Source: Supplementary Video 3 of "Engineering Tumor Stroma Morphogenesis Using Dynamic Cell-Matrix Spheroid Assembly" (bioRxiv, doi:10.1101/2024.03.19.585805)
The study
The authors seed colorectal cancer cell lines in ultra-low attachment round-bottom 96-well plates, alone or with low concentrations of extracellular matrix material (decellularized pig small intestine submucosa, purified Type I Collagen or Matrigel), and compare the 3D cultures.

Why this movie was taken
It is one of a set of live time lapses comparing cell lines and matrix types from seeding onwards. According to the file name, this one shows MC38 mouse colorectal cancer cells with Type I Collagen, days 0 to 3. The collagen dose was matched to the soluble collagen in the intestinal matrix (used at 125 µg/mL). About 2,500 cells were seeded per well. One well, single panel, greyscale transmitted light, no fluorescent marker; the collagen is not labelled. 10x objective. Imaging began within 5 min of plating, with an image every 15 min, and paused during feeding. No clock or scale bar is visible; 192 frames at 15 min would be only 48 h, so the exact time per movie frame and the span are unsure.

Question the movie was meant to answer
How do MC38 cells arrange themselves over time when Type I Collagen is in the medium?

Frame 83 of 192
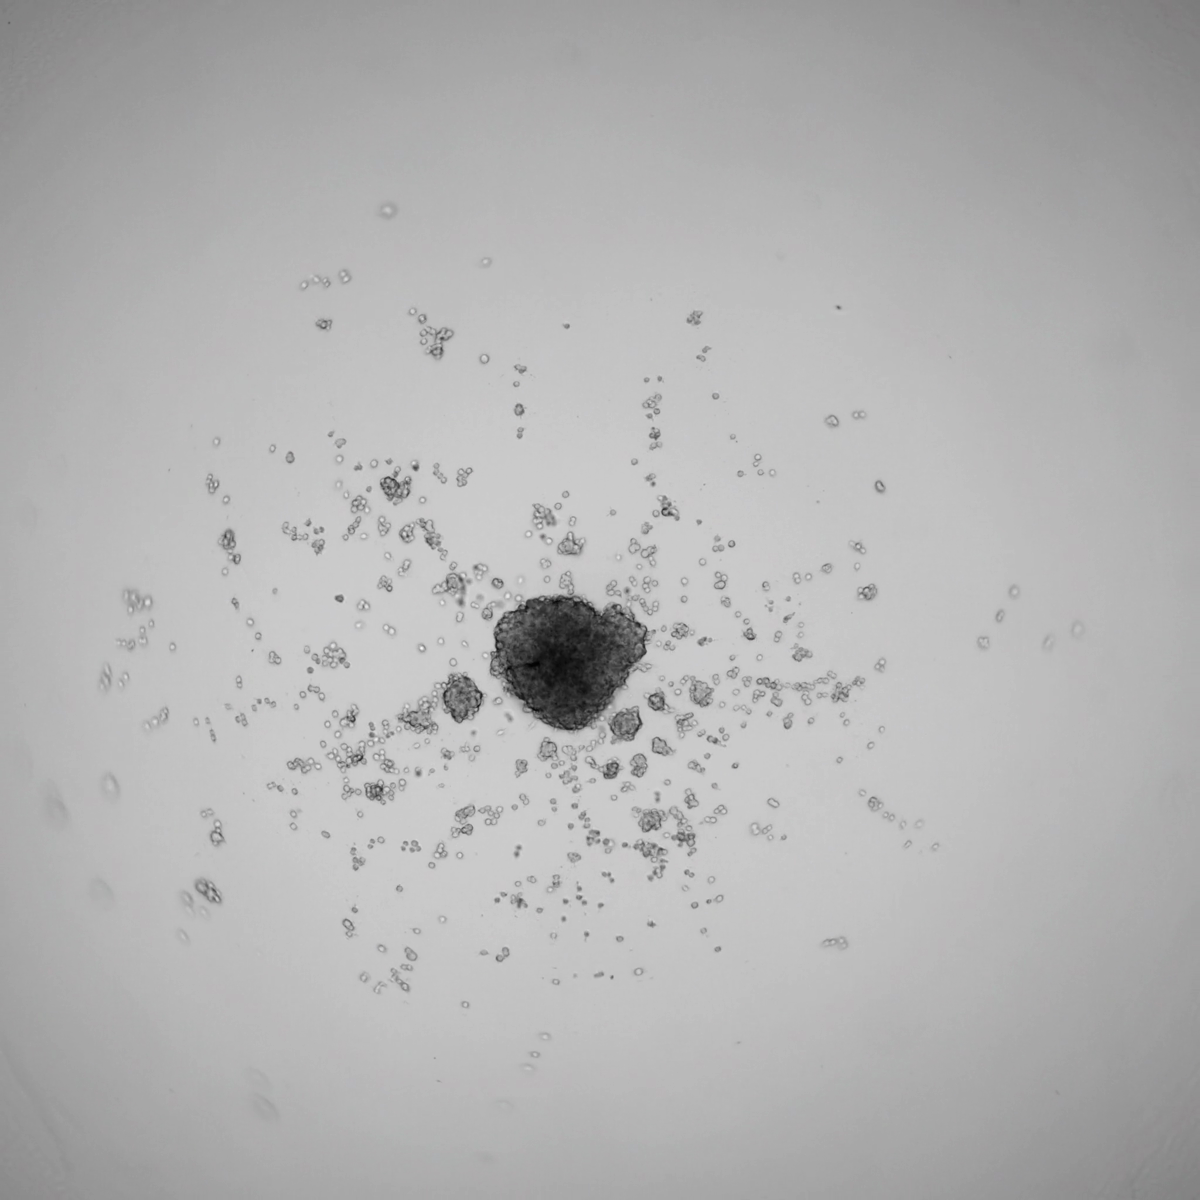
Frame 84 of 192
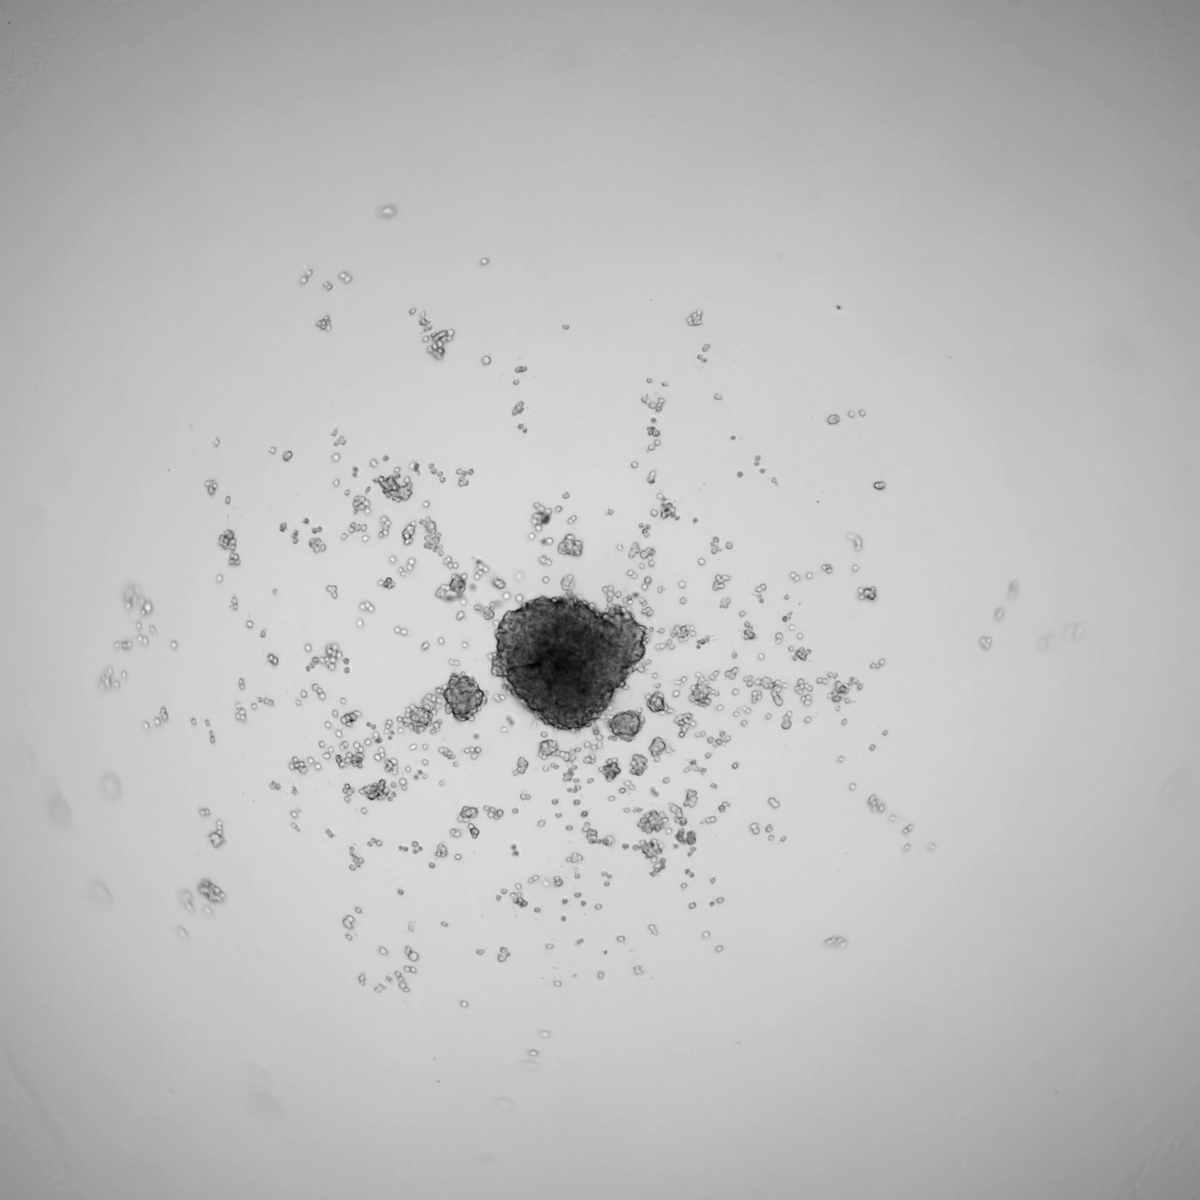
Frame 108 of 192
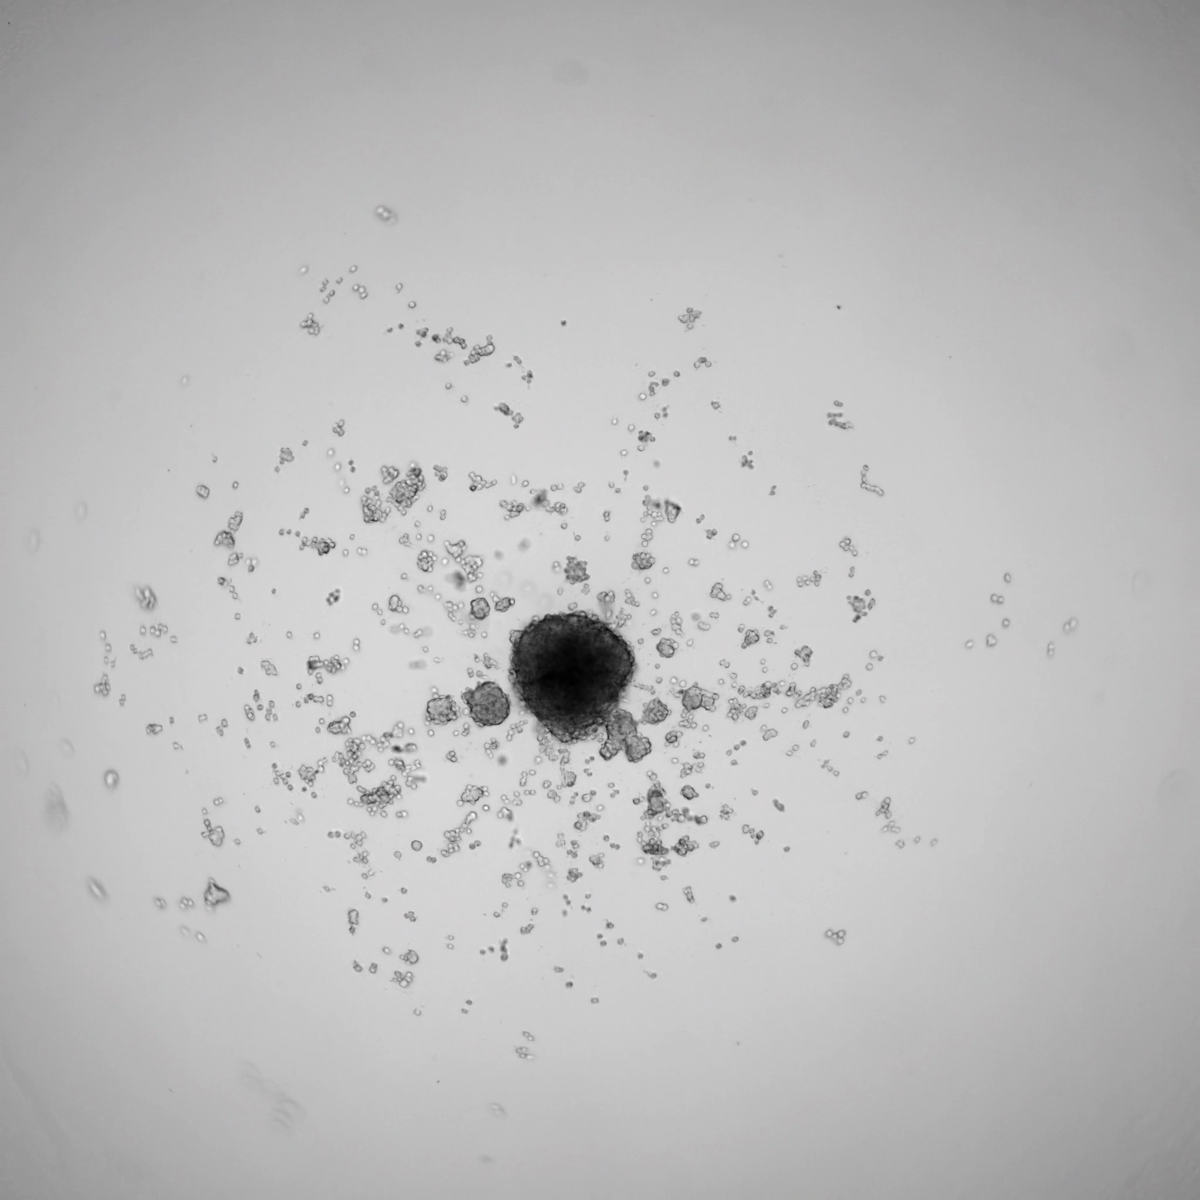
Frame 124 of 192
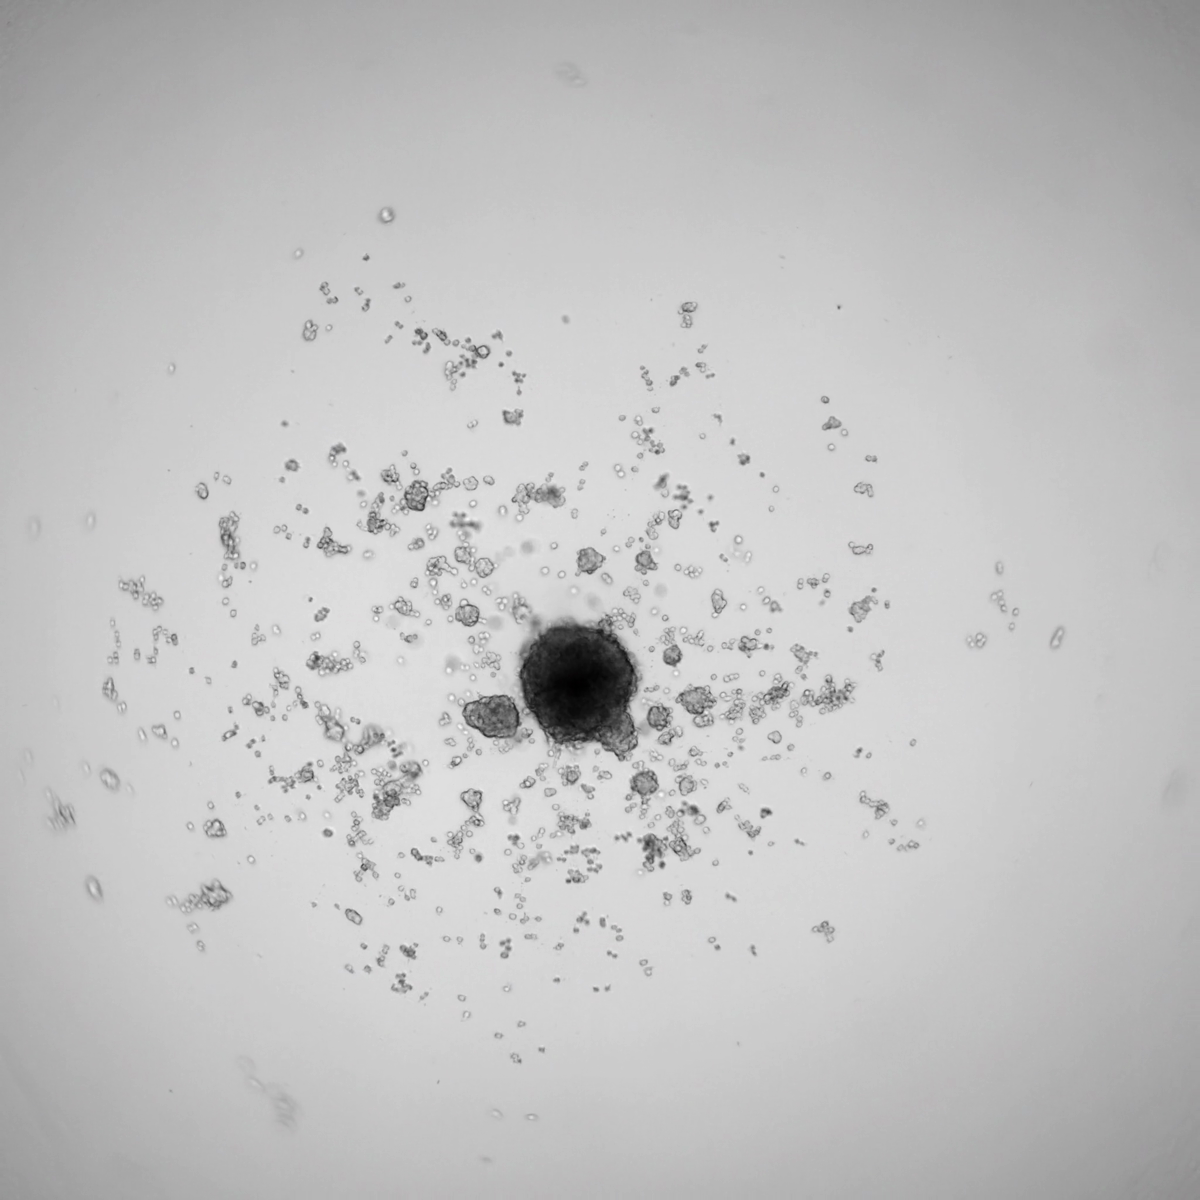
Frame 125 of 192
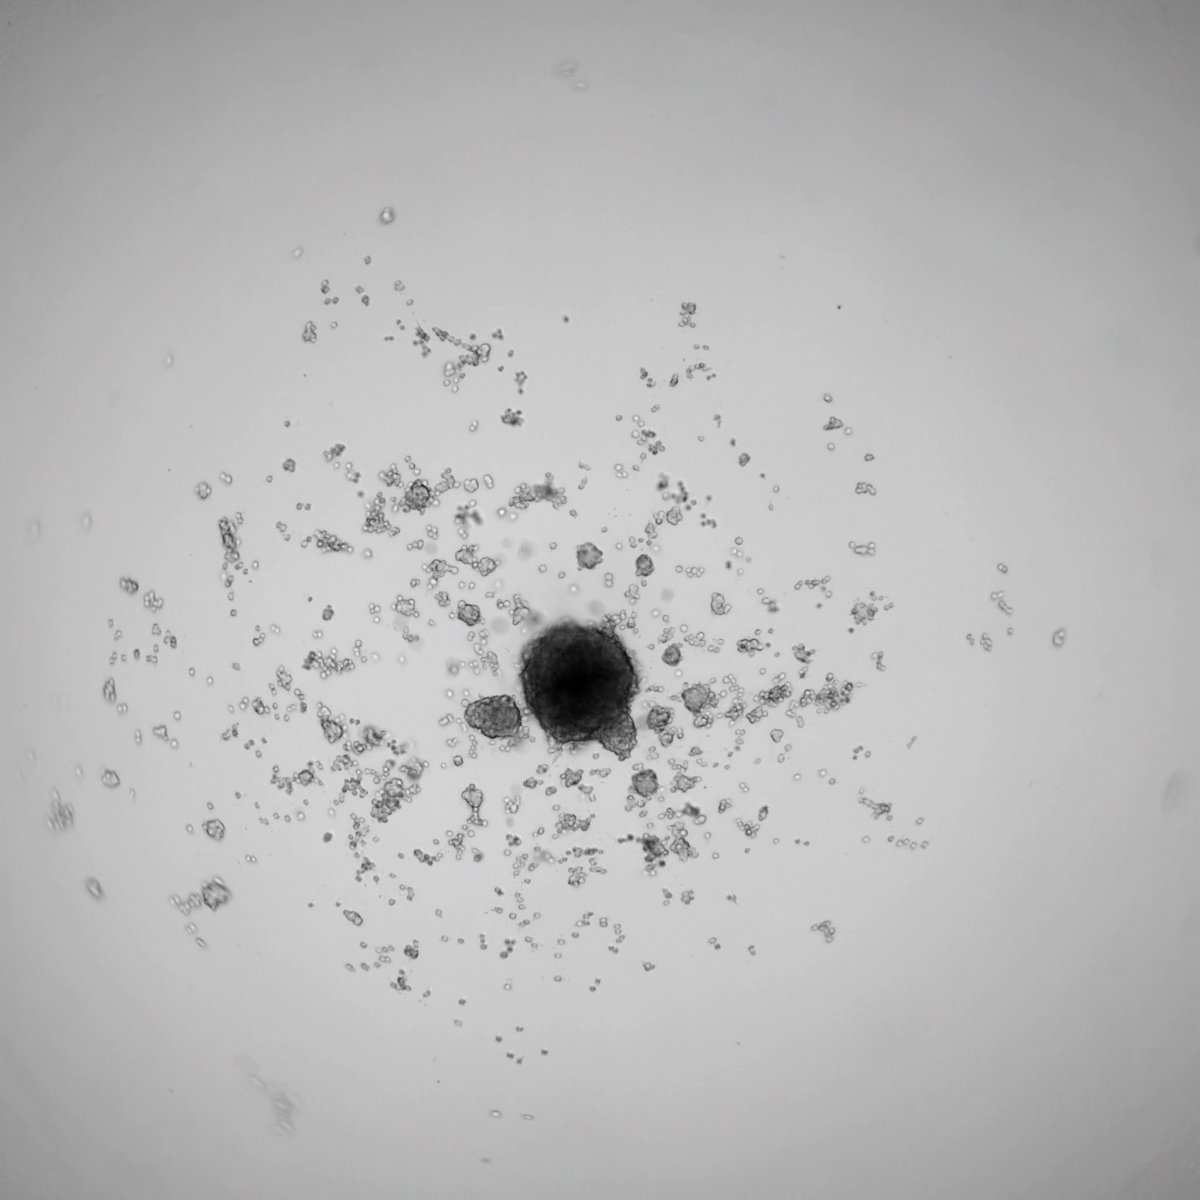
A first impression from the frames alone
The whole spheroid travels away from the place where gravity first gathered the cells. The spheroid's centre moves steadily down and to the right, by roughly a third to a half of its own diameter between frames 83 and 192, and ends well off the centre of the sheet in frames 2 to 6. A small body far out at upper left keeps almost the same position, so stage drift is unlikely to explain it. The late satellite joins from the lower left, so its fusion would pull the centroid against the rightward motion; the right shoulder and lower-right cone account for only part of the shift. If the early sheet marks the lowest point of the floor, passive sliding should hold the spheroid there. I infer unbalanced traction on collagen, loss of a tether on the upper-left side, or slow flow.

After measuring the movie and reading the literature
Tumour ball creeps off-centre in dilute collagen
In one well with dilute collagen, a ball of mouse colon cancer cells crept steadily about half its own width, away from where the cells first settled, and late on the small clusters behind it moved back the other way; the cause was not tested, and balls in three other wells also sat well off-centre at some time.

The cause of this movement is untested: collagen is unlabelled, no force was altered, the low point of the well was not measured, and there is one well per condition.

The movement itself is there. Between frames 83 and 192 the MC38 spheroid moves 42 px down and 33 px right, 0.46 of its diameter. The dark core moves the same 53 px and both edges advance, while a floor speck shifts half a pixel. It ends 64 px from the centroid of the early sheet, of which 23 px was there by frames 84-88.

The inference that a passive spheroid should stay where cells gathered is weak: in 3 of 3 other tracked wells the spheroid lies well off its sheet at some time, including cells alone (62 px at frames 84-88, 23 at the end). The manner differs. The path is straight here (15 of 15 steps forward) and in SIS after fusion (11 of 11), but not in cells alone (9 of 15) or Matrigel (8 of 15). Fusion rounding and lost focus may affect the SIS figure. This is a lead, not a collagen effect.

Nearby bodies mostly close in on the spheroid up to frame 140, those ahead moving against its travel (n=8), those behind with it (n=5). This was not uniform: at 105-130 the three nearest ahead moved forward. The pattern argues against drift or uniform flow and fits contraction of linked matrix, which the authors already propose. Yet a linear fit to neighbours predicts only a quarter of the spheroid's motion, little of its rightward part, and the wrong direction after frame 155.

A later event was missed by the first reader. One blurred lump parts from the upper edge at about frames 154-158. Bodies behind then move backwards (medians -65 px, n=5, and -57 px, n=11), with little motion elsewhere, and a clear area opens. The spheroid had slowed to 0.11 px per frame and resumed at 0.55; the core shows a weaker change, 0.22 to 0.63. A broken link is one reading of a single sequence. It did not start the travel, which began earlier and was fastest at 112-133, when the lower-right cone also joined.

I put uneven pull through matrix at about 50%; a steady bias from plate movement, which the authors mention, remains open. The figure panels I opened (Figs 2, 3, S3) do not show this movement; Fig S2 was not seen because calls ran out. Only the source preprint was opened; other papers are search leads. A real, small, single-well effect of modest interest.

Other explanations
Stage drift: excluded (speck 0.5 px). Fusion or growth as the whole cause: excluded by core and both edges; but the lower-right cone joined at about frames 112-133, when speed peaked, so it may add there (about 25% as main driver of that phase, not separately tested). Uniform slow flow: against the opposite motions; about 5%; a recirculating flow was not tested. Plate movement on a shallow floor: cells alone wander with median step 4.0 px and up to 20 px at frame 137, which plate movement could cause; the collagen path is smoother (0.76) but a steady bias is not excluded; about 25%. True low point at lower right: unmeasured, sheet centroid is only a proxy; about 10%. Active crawling or rolling of the spheroid: not testable in a dark interior; about 10%. Rivals overlap and need not sum to one.

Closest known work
Nearest paper opened: PMC11188064, the source preprint itself (read by DOI): same system, directed coalescence and the mesh hypothesis. Left as new: the main spheroid's own measured travel away from the settling point, and reversed motion of rear bodies, in one well. No other paper was opened. Leads from search openings only: PMC6478854, contracting fibroblasts deform collagen and attract macrophages over hundreds of micrometres; PMC3382645, smooth muscle cells displace collagen fibres up to 300 um; PMC11244807, model of contractile clusters joined by dense collagen bands; PMC8786814, theory of cell-monolayer clusters on stiffness gradients; PMC11508842, collagen I in medium aids endothelial aggregation; PMC13248798, cell-microgel spheroid assembly by migration. Absence from print is not established.

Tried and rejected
Stage drift. Fusion as whole cause. Carriage by the mean neighbour field: predicts about a quarter at 83-140, a fifth at 105-130, and the wrong sign at 155-192. Tether loss as start of travel: motion precedes it and is fastest before it. Off-centre position as a collagen effect: 3 of 3 other tracked wells show it at some time. Illumination centre as well centre: shifts about 20 px in x over the movie, not used. CT26 tracking: failed at one threshold, merged mass at the next. SIS jump at frame 110: two bodies joining in the mask, so only frames 112 on were used.

